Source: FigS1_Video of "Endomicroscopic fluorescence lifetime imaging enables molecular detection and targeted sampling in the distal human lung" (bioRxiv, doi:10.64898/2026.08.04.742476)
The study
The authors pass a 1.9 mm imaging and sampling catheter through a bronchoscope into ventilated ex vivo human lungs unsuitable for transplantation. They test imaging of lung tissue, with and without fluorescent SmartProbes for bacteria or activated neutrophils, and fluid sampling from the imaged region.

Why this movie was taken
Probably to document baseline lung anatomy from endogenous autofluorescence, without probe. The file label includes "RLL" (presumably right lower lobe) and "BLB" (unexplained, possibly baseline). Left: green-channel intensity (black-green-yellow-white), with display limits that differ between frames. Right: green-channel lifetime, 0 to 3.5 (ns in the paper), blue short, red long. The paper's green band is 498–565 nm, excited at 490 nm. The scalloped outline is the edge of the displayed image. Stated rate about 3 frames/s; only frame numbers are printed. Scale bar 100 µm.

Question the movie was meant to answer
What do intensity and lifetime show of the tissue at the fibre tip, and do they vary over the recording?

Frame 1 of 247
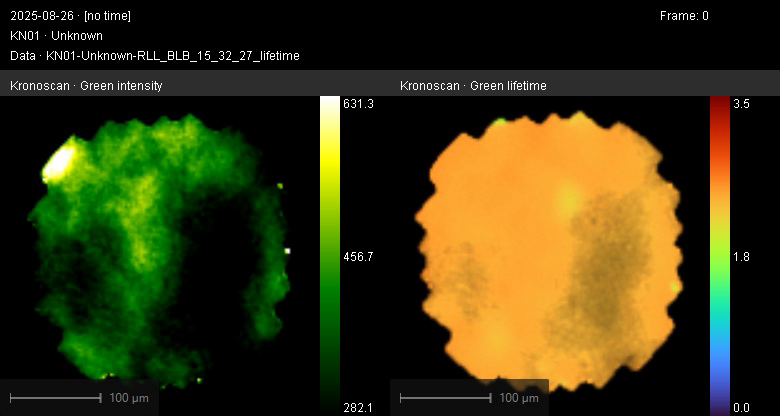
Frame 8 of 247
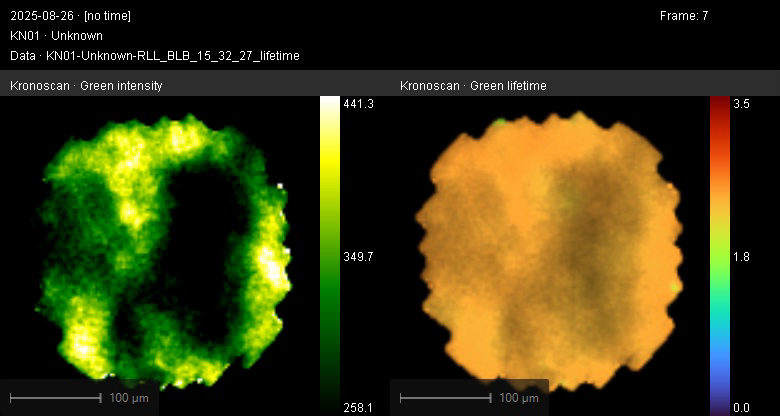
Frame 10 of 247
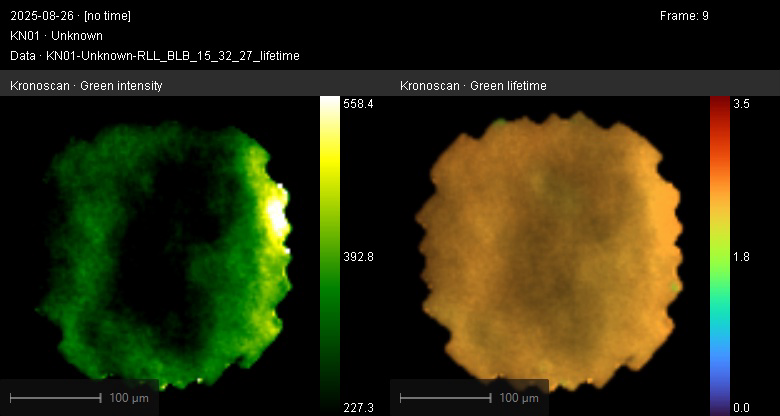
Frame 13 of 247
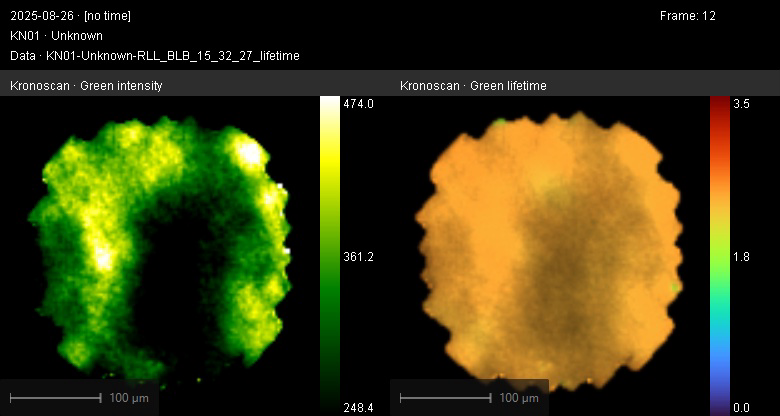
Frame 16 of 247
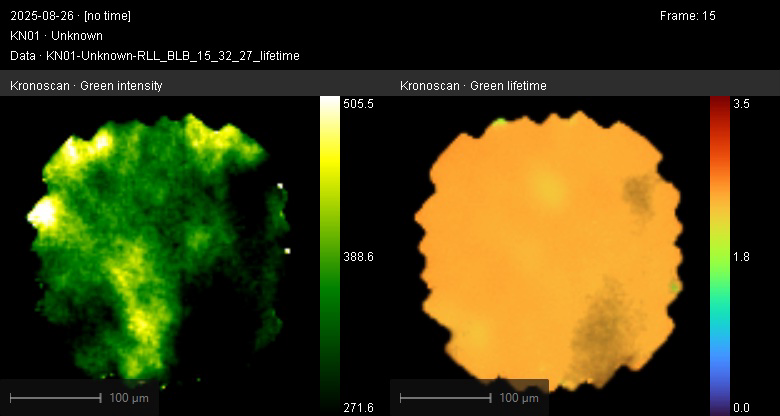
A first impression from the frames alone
Lifetime averaging looks centred in time, which places the large lifetime drop inside the unseen 61-65 counter gap. Seen and noted: the first short-lived patch fades evenly from the start, while tissue is still almost still. It is about half gone at frame 8, around the first abrupt slip, and gone by frame 16 as a copy grows 20 µm away. A trailing average could not start fading before the movement; a window of about 7 frames either side would, with its midpoint at the slip. Applied to the later drop, which runs from about counter 57 to 70, the midpoint is near 63-64, within the missing frames. Inference: the bright curved band at frame 62 may still have had the old lifetime, and the change came with whatever happened in the gap. Lifetime frames can then show tissue that has not yet arrived, which matters for any frame-matched intensity-lifetime comparison.

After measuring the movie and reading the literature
Lifetime picture blends frames before and after
In two of three lung videos examined, the colour-coded lifetime picture behaves as a running average of 17 frames, most likely centred on the frame shown, so it can show tissue up to 8 frames (almost 3 seconds) before that tissue appears in the intensity picture, and one apparently gradual lifetime drop is better read as an abrupt change inside a short unshown stretch as the fibre enters the alveolar space.

As the fibre passes from a blurred surface into the alveolar network, the lifetime panel seems to slide from about 2.38 to 2.13 ns over some 14 frames. The first reader suspected averaging centred in time. That is largely right.

What could not be tested comes first. There are no raw decays or code, and in counters 0-62 intensity texture does not predict lifetime well enough to place the window directly.

Seen. In 6 of 6 segments from two movies, lifetime changes are most anticorrelated at a lag of 17 frames: what enters the average leaves 17 frames later. Where intensity texture is informative, information enters 8 frames ahead and leaves 9 back. Of 625 windows, 8 back/8 forward is best in the NAP movie's first 170 counters (r 0.44; trailing 17, 0.12) and within 0.002 of the best in the main movie after the gap. Centred beats trailing at 86 of 101 sites (NAP, 0-168) and at 88 and 87 of 103 (main, after the gap). Against this, a future-only window does better in main 65-150, and the fast end of the NAP movie gives no position.

The early stretch rests on two single events. The patch fades as a start-shortened centred window predicts for a slip after counter 6, about when intensity begins to move. The drop starts at 65-8=57 and is complete at 70, just after 61+8=69; its 14 steps are 17 less the three missing frames.

Inferred. Unaveraging gives about 2.37 ns up to counter 61 and about 2.1 from 65, so the change was abrupt and lies in the gap, and the curved band at counter 61 still had the old field-average lifetime. Missing frames were probably left out before averaging.

The consequence is plainest at one traced site in the NAP movie (Fig. S5): lifetime falls from 2.74 to 2.30 ns over counters 81-88 while displayed intensity stays near 0.13; the bright object comes at 90-96. Lifetime there follows 17-frame-averaged intensity, and over the stretch texture matches averaged better than same-frame intensity (0.79 against 0.69).

The paper reports entry into the alveolar space at about 20.38 s, matching the gap, and excludes moving frames, but I found no description of lifetime averaging in the text or the figures opened. The nearest work, TRACER, averages registered frames and admits the cost for small moving objects. This is an ordinary processing artefact. It matters for same-frame intensity-lifetime comparison in these videos; whether it reached the paper's counts is unknown.

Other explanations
Trailing 17-frame average: would put the change at counter 57, needs a ramp of 17 counters (14 seen), edges at 0/-17 (not seen), r 0.03-0.12. 0.04.
Leading (future-only) window: does better in main 65-150 but is far worse in the NAP movie (best leading 0.15 against 0.44), in main 150-250 (0.086 against 0.204), and the exit edge at -9 excludes it. 0.03.
Centred but not exactly 8/8, or weighted: 8/7 and 7/9 are close in the main movie. 0.12.
Averaging before frames were dropped (62-64 included): less smooth deconvolution (TV 11.3 against 2.5) and predicts steps at 54-56 or 71-73, which are flat; one gap only. 0.08.
Real gradual lifetime change: does not explain sharp ramp ends, the 17-frame dip, or lifetime leading intensity at a site. 0.01.
Codec or display blending: would smear intensity and counters too; they are sharp. A small term at lag 0/-1 is probably hue-decoding cross-talk. 0.01.

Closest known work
Nearest: PMC12251131 (opened at passages; TRACER, cited by the source as its ref. 23): registers pulmonary FLIM sequences, removes uninformative frames, fuses by averaging, and warns that averaging may lose small dynamic objects. Same: averaging and its cost. Differs: registered fused images; no sliding per-frame display or look-ahead in the passages read.
PMC6363193 (opened at passages): combined 10 static frames for clarity, stated openly; not a moving window.
PMC13155838 (opened at passages): fibre lifetime unmixing, not close.
What is left as new: only that these two supplementary videos carry an undescribed 17-frame window. That a centred moving average makes a step look like a ramp starting early is established knowledge.

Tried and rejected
Mean-ramp fit with free window and offset: ambiguous. Single-lag correlation: blurred by slow tissue persistence in the main movie, and edges unclear in NAP 170-250. High-passed autocorrelation: noise-dominated, no dip. File position instead of counter: 0.189 against 0.192 (main), 0.298 against 0.343 (NAP, 14 gaps). Over main 0-250 pooled the best window is 2/8 (0.203; 8/8 0.192), because 0-62 carries no usable texture relation. NAP 170-250: best 17/10 at 0.13, 8/8 0.002. file13: not testable.

